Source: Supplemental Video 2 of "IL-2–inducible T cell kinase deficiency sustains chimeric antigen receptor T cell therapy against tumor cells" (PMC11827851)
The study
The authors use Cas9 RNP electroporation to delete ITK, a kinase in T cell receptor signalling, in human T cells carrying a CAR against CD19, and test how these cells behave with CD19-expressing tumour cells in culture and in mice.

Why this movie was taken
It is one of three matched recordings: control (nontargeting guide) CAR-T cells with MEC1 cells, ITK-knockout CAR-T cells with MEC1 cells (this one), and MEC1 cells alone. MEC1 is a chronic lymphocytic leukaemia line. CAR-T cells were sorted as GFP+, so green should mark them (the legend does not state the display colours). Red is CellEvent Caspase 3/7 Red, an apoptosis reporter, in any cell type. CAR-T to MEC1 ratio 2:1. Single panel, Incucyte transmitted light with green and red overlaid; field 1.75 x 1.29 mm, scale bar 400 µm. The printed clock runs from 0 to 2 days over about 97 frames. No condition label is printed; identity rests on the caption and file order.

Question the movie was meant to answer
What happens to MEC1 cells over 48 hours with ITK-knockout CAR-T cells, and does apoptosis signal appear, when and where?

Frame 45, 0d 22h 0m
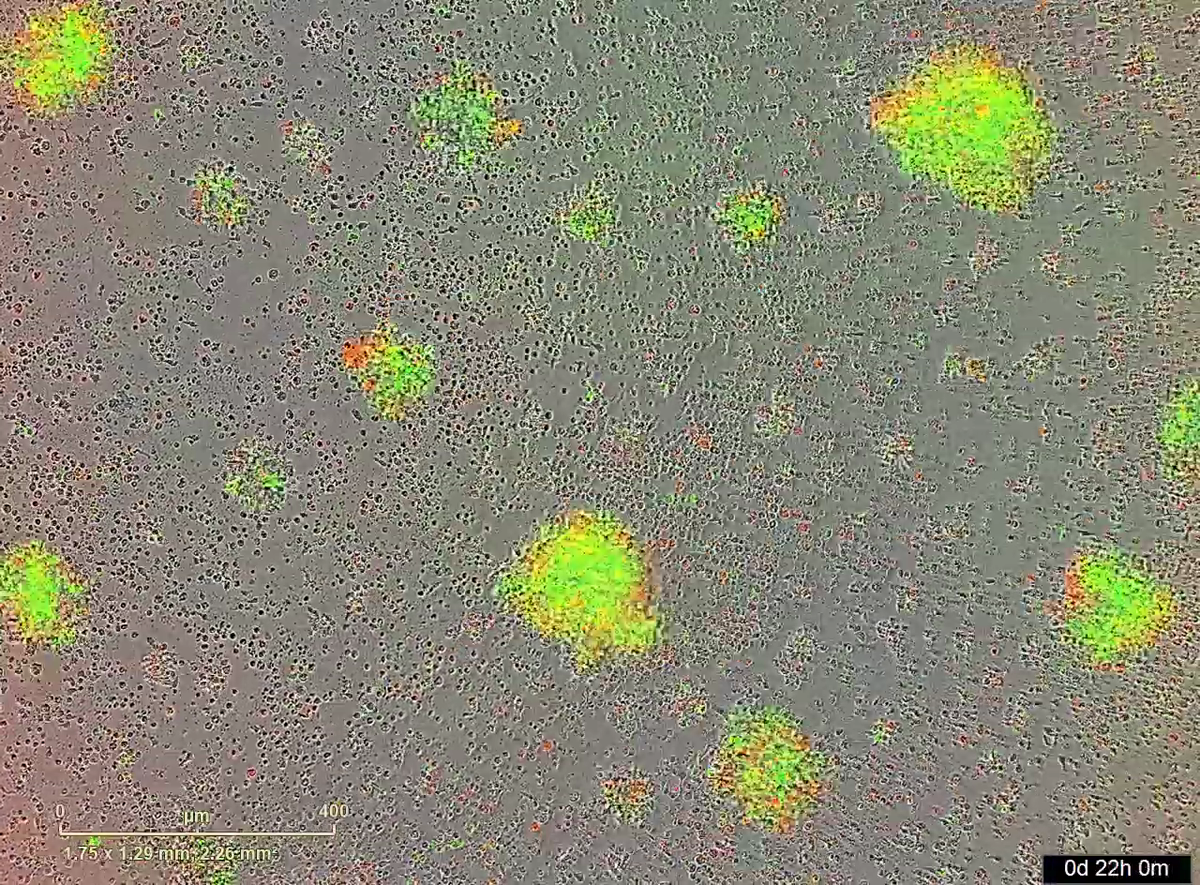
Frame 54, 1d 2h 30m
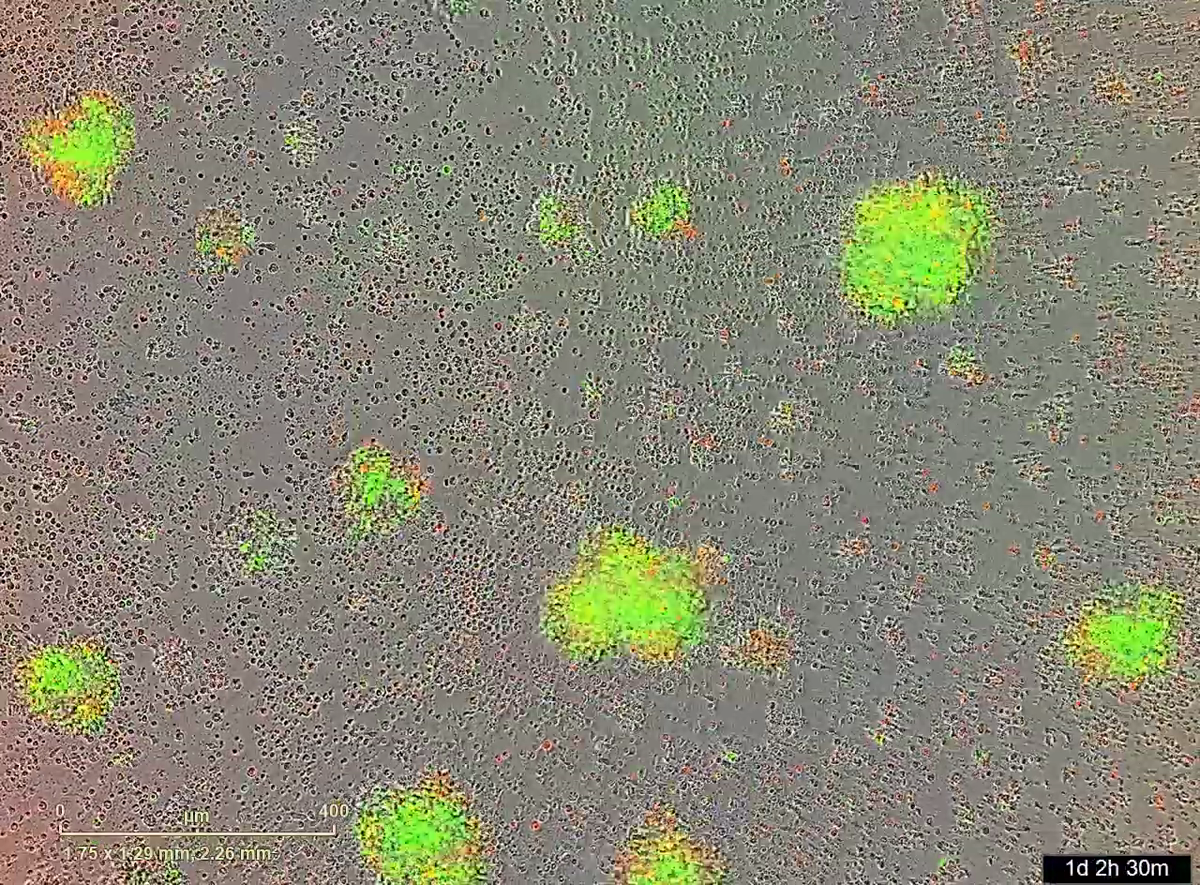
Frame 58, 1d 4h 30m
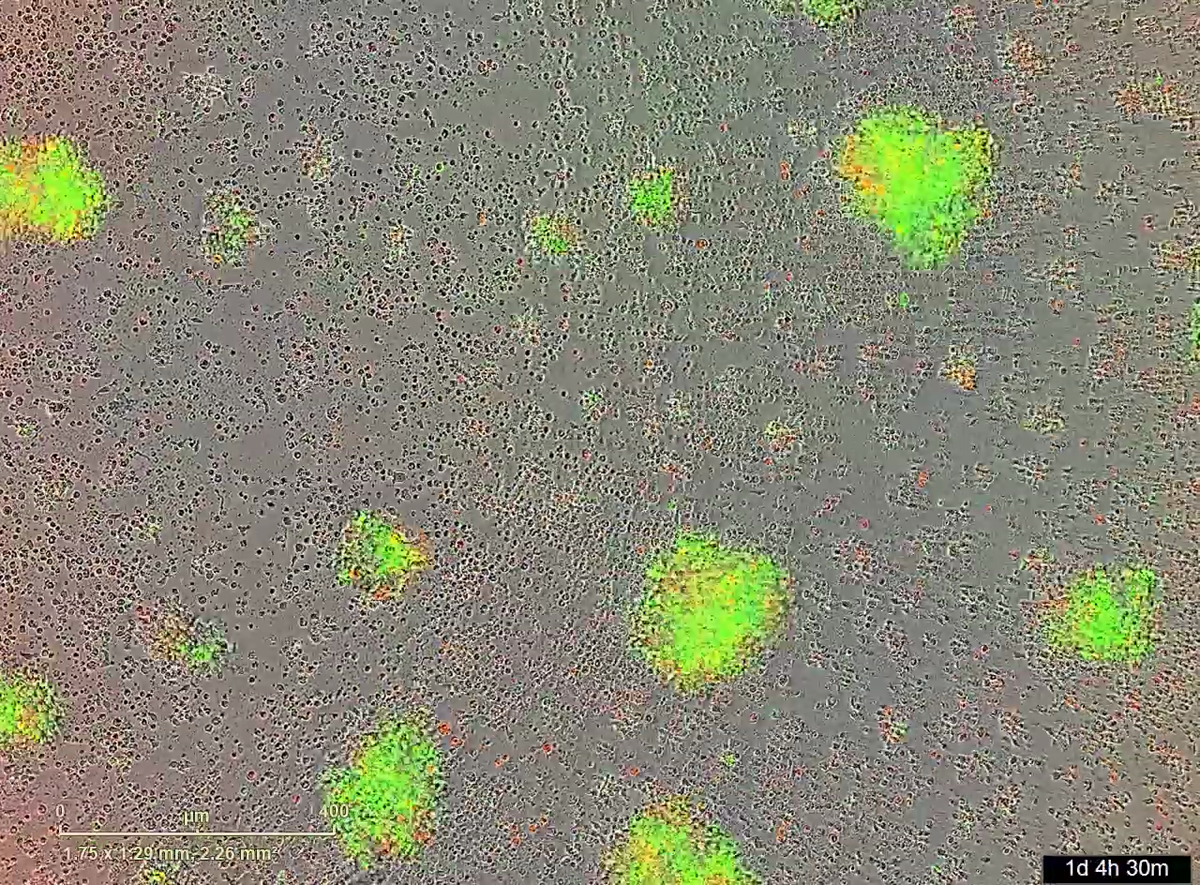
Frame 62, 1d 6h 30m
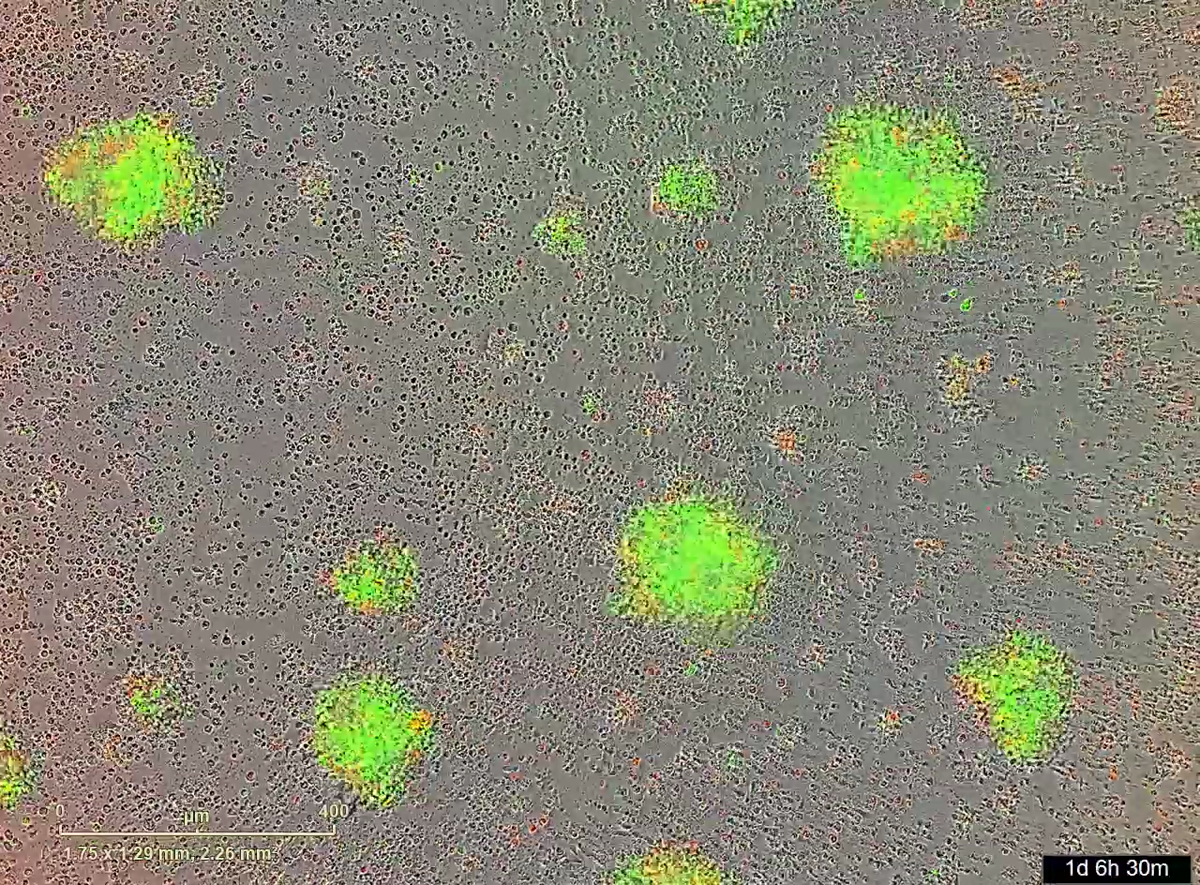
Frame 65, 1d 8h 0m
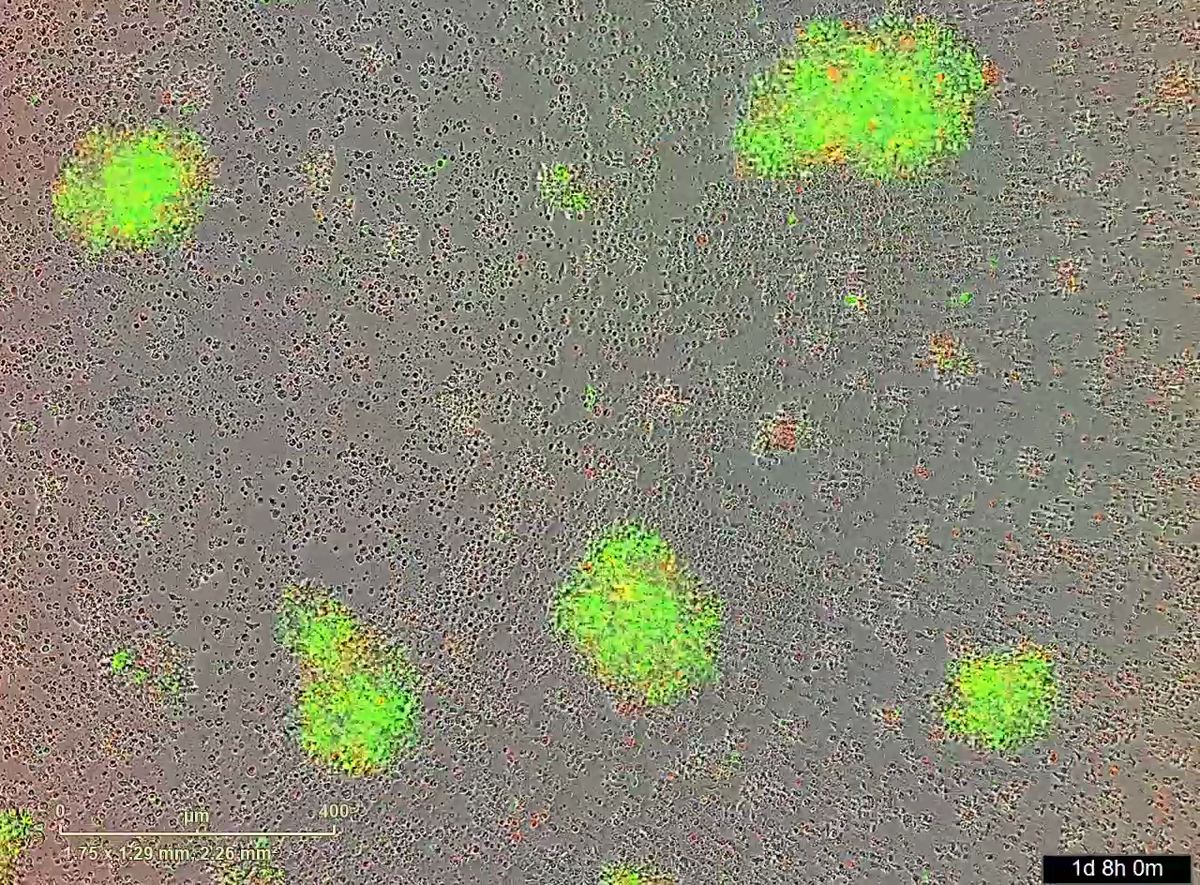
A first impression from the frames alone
A second, persistent population of small GFP-poor, caspase-flecked clumps coexists with the GFP-rich aggregates. Seen: from about 22 hours, and plainly by 42 to 48 hours, many small pale clumps dot the ground. They hold little GFP, often a few caspase 3/7-positive cells, and hardly move while the large aggregates travel hundreds of micrometres. The notes follow only the clumps that get captured. Inference: these may be surviving MEC1 cells adhering to each other, mixtures of dead cells, or T cells with little GFP. MEC1 cells alone also clump in the matched recording. This is where residual leukaemia could hide from a count based on large isolated cells, so it bears directly on whether targets are cleared.

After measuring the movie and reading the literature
Small pale clumps look like debris, not refuges
Small, nearly stationary clumps with little green lie between the big green aggregates; about four in five are made of small bodies that keep their arrangement for half an hour, and control CAR-T cells give them too, so they look more like dead-cell litter than a hiding place for leukaemia cells, though no stain proves it.

When CAR-T cells meet MEC1 cells, green aggregates gather, travel and merge, and the ground between them fills with small bodies. The first reader saw pale clumps there and asked whether leukaemia could hide in them. No stain identifies the cells, so what follows on life or death is inference.

The clumps exist, but their number says nothing: the detector finds as many before killing and in MEC1 alone. Persistence is above chance but partial. At four frames from 22 to 44 h, 313 of 817 sites are still occupied 4 h later, 38% against 8-10% for shifted positions. Tracked sites drift about 8 um in 4 h, large aggregates about 144 um, though slow sites are favoured by the linking and some clumps move. They are already there by 9.5 h, and only 98 of 817 carry appreciable red.

Two tests bear on content. Living MEC1 clumps rearrange: in MEC1 alone only 229 of 789 sites keep their texture over half an hour. In this movie 674 of 817 do, whereas early on only 43 of 145 did. MEC1 cells are also large: 34% of cores in MEC1-alone sites exceed 80 um2, against 3.3% here. Sites that are both restless and large-celled number 46 of 817, against 498 of 789 in MEC1 alone.

Several results limit this. One site in five still holds a large core, and 18% are not still. Clumped spots are no stiller than other ground at 22 h, and in nt-KO are looser. Small cores also fit T cells, and only 4-5% of cells look green at the start, when two-thirds should be GFP+; so low green does not exclude T cells. Ground cores increase with time, which may be fragmentation or new cells.

The nt-KO movie repeats the picture: 499 of 734 sites still, 2.3% large cores, 55 restless and large-celled. Nothing is specific to ITK loss. The Methods fit dead litter: wells were poly-L-ornithine coated and, the authors say, red disappears once cells die. The paper does not describe the clumps but measures survivors: about 1.7% CD19+ live cells with ITK-KO and 0.4% with nt-KO after one round, with high lysis in both arms. A few survivors in or out of clumps fit these figures.

Verdict: a real, ordinary feature, probably dead-cell litter (about 70%). Mobile CAR-T clusters that carry tumour cells are known (PMC6891905). The refuge reading is not supported, nor fully excluded. CD19, CD3 and viability staining at 48 h would settle it.

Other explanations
1. Living MEC1 cells as the main content (refuge): about 7%. For: MEC1 clumps alone; 21% of sites hold a large core; large ground cores creep from 72 to 112/mm2. Against: 46 of 817 sites are both not still and large-celled; similar picture with nt-KO; flow CD19+ about 1.7% of live cells. Small or shrunken survivors are not excluded.
2. T cells, live or quiescent, below the GFP display threshold: about 18%. For: at frames 2-3 only 4-5% of cores look green though two-thirds should be sorted GFP+, and late core size fits T cells. 'GFP-poor' does not mean 'not a T cell'. Against: 82% of sites keep their arrangement over 0.5 h; motile T cells would not. Quiescent T cells could.
3. Detector or compression artefact: about 5%. Against: clumps visible by eye, tracks up to 26 h. It does inflate counts and tint.

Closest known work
Nearest: PMC6891905 (opened, passages): CAR-T cells merge into large clusters that envelop, lift and carry tumour cells. Same: mobile CAR-T clusters and target loss. Differs: patterned myeloma islands; no immobile litter in the passages read. Left as new: only a description of still, GFP-poor litter between clusters in a CLL suspension co-culture. PMC11827851 (opened, source): residual CD19+ by flow, no spatial description. PMC4146575 (opened, passages): MEC1 mainly solitary with few small aggregates; Movie 3 shows larger ones, on coated plastic. Abstract only: PMC7668269 (T-cell swarming); PMC8744335 (separating unbound CAR-T and dead cells from tumour spheroids is a known obstacle).

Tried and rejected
Clump counts as evidence of a new population: rejected, since the detector finds as many at frame 3 and in MEC1 alone. Unregistered patch correlation: failed on nt-KO because of about 60 px stage jumps; replaced by registration (25) and the per-clump test with mismatched-site null (40, 41). Scale-space peak (17): always the smallest scale. Scripts that failed or stopped: 12, 13, 21, 40 (after frame 75; completed in 41 with frame 89). Comparing the two CAR-T arms on stillness, or on large cores (112 vs 77/mm2 at frame 97; 3.3% vs 2.3% in sites): not claimed, one well each.

